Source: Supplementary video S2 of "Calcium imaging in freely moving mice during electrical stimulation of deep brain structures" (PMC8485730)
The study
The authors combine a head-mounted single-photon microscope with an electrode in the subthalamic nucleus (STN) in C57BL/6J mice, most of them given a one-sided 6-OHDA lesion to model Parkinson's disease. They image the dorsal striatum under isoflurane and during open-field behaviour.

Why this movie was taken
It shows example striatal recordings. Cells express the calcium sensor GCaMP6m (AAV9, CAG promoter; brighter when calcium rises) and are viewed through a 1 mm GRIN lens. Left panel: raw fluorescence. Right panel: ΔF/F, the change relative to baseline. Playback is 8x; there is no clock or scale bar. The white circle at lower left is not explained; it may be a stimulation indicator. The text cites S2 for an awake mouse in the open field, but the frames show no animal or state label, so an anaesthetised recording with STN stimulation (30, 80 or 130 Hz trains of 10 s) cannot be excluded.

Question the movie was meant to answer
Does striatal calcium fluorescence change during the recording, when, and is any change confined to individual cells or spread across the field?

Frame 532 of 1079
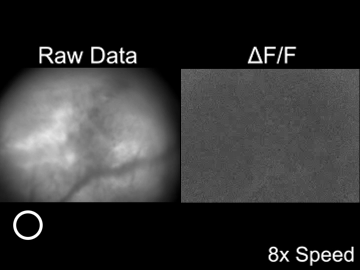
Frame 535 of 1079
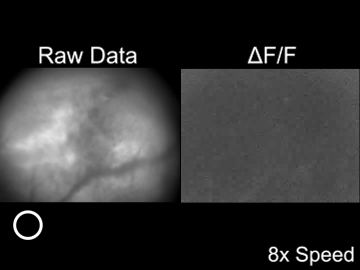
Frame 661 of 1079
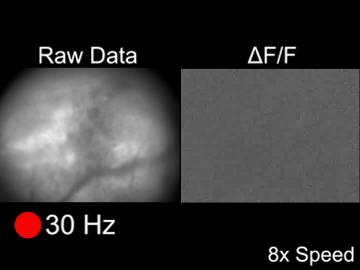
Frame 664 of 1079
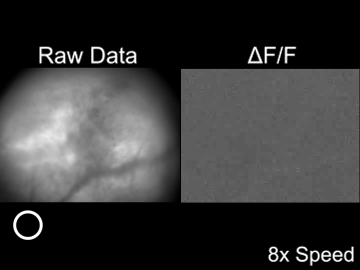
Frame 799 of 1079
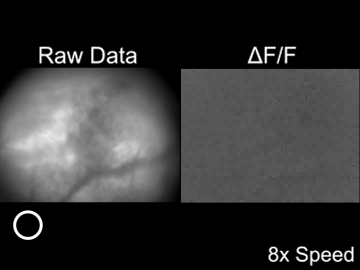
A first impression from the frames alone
Delayed second fall: a partly raised plateau holds for about 7-8 s after 130 Hz, then gives way. Seen: after the first 130 Hz train the shared signal stays partly raised for about 8 s (frame 493 is still raised) and then sinks (524, 532). After the second train it again holds for about 7 s (level still intermediate near 1047), then drops to a very low level (1078). These times assume 10 s trains. Established: GCaMP6m decays over about a second, so simple clearance should fall smoothly from offset rather than hold and then collapse. Inference: a similar latency in two trains suggests a timed process, such as a brief network afterdischarge that terminates, a prolonged astrocyte or neuromodulator phase, or a delayed vascular change. The second drop follows a brief tissue shift, so movement could contribute, and there are only two trains.

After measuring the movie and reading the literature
Two-step calcium decline after 130 Hz stimulation
In both 130 Hz trains of one recording, the diffuse calcium-sensor glow in the mouse striatum falls, pauses at a half-raised level and falls again, clearly in the first train and weakly in the second; the paper's own figures already plot this shape without commenting on it, and its cause is untested.

The cause cannot be tested here: there is no calcium-insensitive channel and no electrical recording. What can be tested is the shape, and it is only partly as reported.

In both 130 Hz trains the diffuse striatal signal peaks 2-3 s after onset, collapses to about 35-40% of peak by 6 s with the indicator still on, and rebounds slightly near 8 s. So the intermediate level starts before indicated offset. In the first train it is nearly flat to about 16 s, then falls at 3.0 units/s. In the second it slopes throughout (1.3, then 3.5 units/s). A decay with a delayed step is favoured strongly in the first train (ΔAICc 25.8; 12 of 12 tiles), modestly in the second (5.8; 6 of 12), and in none of four 30 or 80 Hz trains (0 of 48 tiles). Simulated smooth decays gave such scores in 4 of 360 runs. The midpoint of the second fall differs, 22 and 17 s after onset, which weakens the idea of a timed process. Post-offset curvature in train two is nil.

The shoulder is mainly diffuse. After surround subtraction, 2 of 9 cells show it in train one and 0 of 9 in train two; subtraction could hide a shared component. Displacement is small, absent at the first break, and removing displaced frames leaves the result. The raw panel agrees.

I read this as a fast diffuse response that fails, exposing a slower one, followed by an undershoot. That is inference. Blood absorption remains open because the late fall is almost uniform over vessel and tissue; glia are possible with this promoter; an afterdischarge is possible. Sensor clearance of one second is a poor yardstick, since background after 80 Hz decays over 11-17 s.

The paper already plots it. Figure S5A shows ROI traces from this same field with notch, shoulder and second fall after 130 Hz. Figure 5E shows it in another field in 3 of 3 trains. The text treats the signal as out-of-focus background and does not remark on its shape.

One discrepancy matters. Stimulation bars in Figures 5E, 6E and S5A are about 5 s wide, while Methods and movie say 10 s. If 5 s is right, the rebound follows stimulation; if 10 s, it begins within it. Cell and background timing point opposite ways.

The nearest outside paper I opened, on 10-s cortical trains (PMC11002944), shares transient activation and later undershoot but not, in the passages read, a shoulder. What remains is an unremarked, already plotted feature of modest interest.

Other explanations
1. Afterdischarge or network rebound that stops (first reader). For: 130 Hz only; jagged shoulder in Fig. 5E. Against: little re-firing in resolved cells; rebound starts within the indicated train; latency 5 s different between trains. Test needed: LFP/units, cannot be run. About 20%, higher if trains were 5 s.

2. Haemodynamic absorption on top of a smooth calcium decay. For: undershoot of about 2-2.5% of raw, nearly uniform (vessel -2.8, adjacent -2.5, field -2.4%); GFP alone can show sensor-sized changes (PMC12119086). Against: no step in vessel/tissue ratio; similar undershoot not evident in Fig. 5E. Test needed: reference channel, cannot be run. About 30% as a substantial contributor (can coexist with the main reading).

3. Slow astrocyte or neuromodulator phase. For: the CAG promoter is not neuron-specific. No direct evidence. About 15%.

4. Movement/defocus. Small shifts near 1045 and 1061 in train 2; none at the break in train 1. The hold survives their removal. About 5%; pure focus changes were not measured separately.

5. Baseline drift/bleaching or display scaling. Drift inflates the undershoot; it cannot make a hold. Under 5% for the shape.

6. Simple indicator clearance. Rejected strongly in train 1, modestly in train 2. The reader's one-second yardstick is weak: fitted background decay after 80 Hz has a time constant of about 11-17 s.

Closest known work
Nearest: PMC8485730 (source, opened): the same shape plotted in Figs 5E and S5A, unremarked. What is left as new is only the measurement and the remark.

Nearest outside paper: PMC11002944 (opened in part): 10-s intracortical trains, GCaMP6s mice. At 100 Hz activation is transient; after a 10 Hz train fluorescence dips below baseline about 5 s after offset, with similar patterns at 100 Hz, and blood signals outlast calcium. Same: transient high-frequency response, later undershoot. Differs: cortex, local stimulation, haemodynamic correction; no shoulder with a second break in the passages read.

PMC9342952 (opened in part): STN stimulation photometry in parkinsonian mice; notes bulk striatal signals are more prolonged than firing. Passages read concern STN and SNr.

PMC12119086 (opened in part): haemodynamic occlusion with GFP; supports a rival.

PMC6338468 (not opened, abstract only): diffuse striatal cholinergic neuropil signal separable from somata; no electrical stimulation.

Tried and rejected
Motion as cause (registration). Display scaling (raw panel agrees). Repeated frames: none. Single and double exponential decay. Vessel-specific signal: no step in ratio; thresholded vessel area follows brightness and is not a usable diameter. A fixed latency: not supported, midpoints 22 and 17 s after onset. A shoulder wholly absent from cells: not supported, 2 of 9 in train 1. A sharp break in train 2: exaggerated by a displaced frame at 1045. Literature searches found no described second striatal calcium phase after DBS.

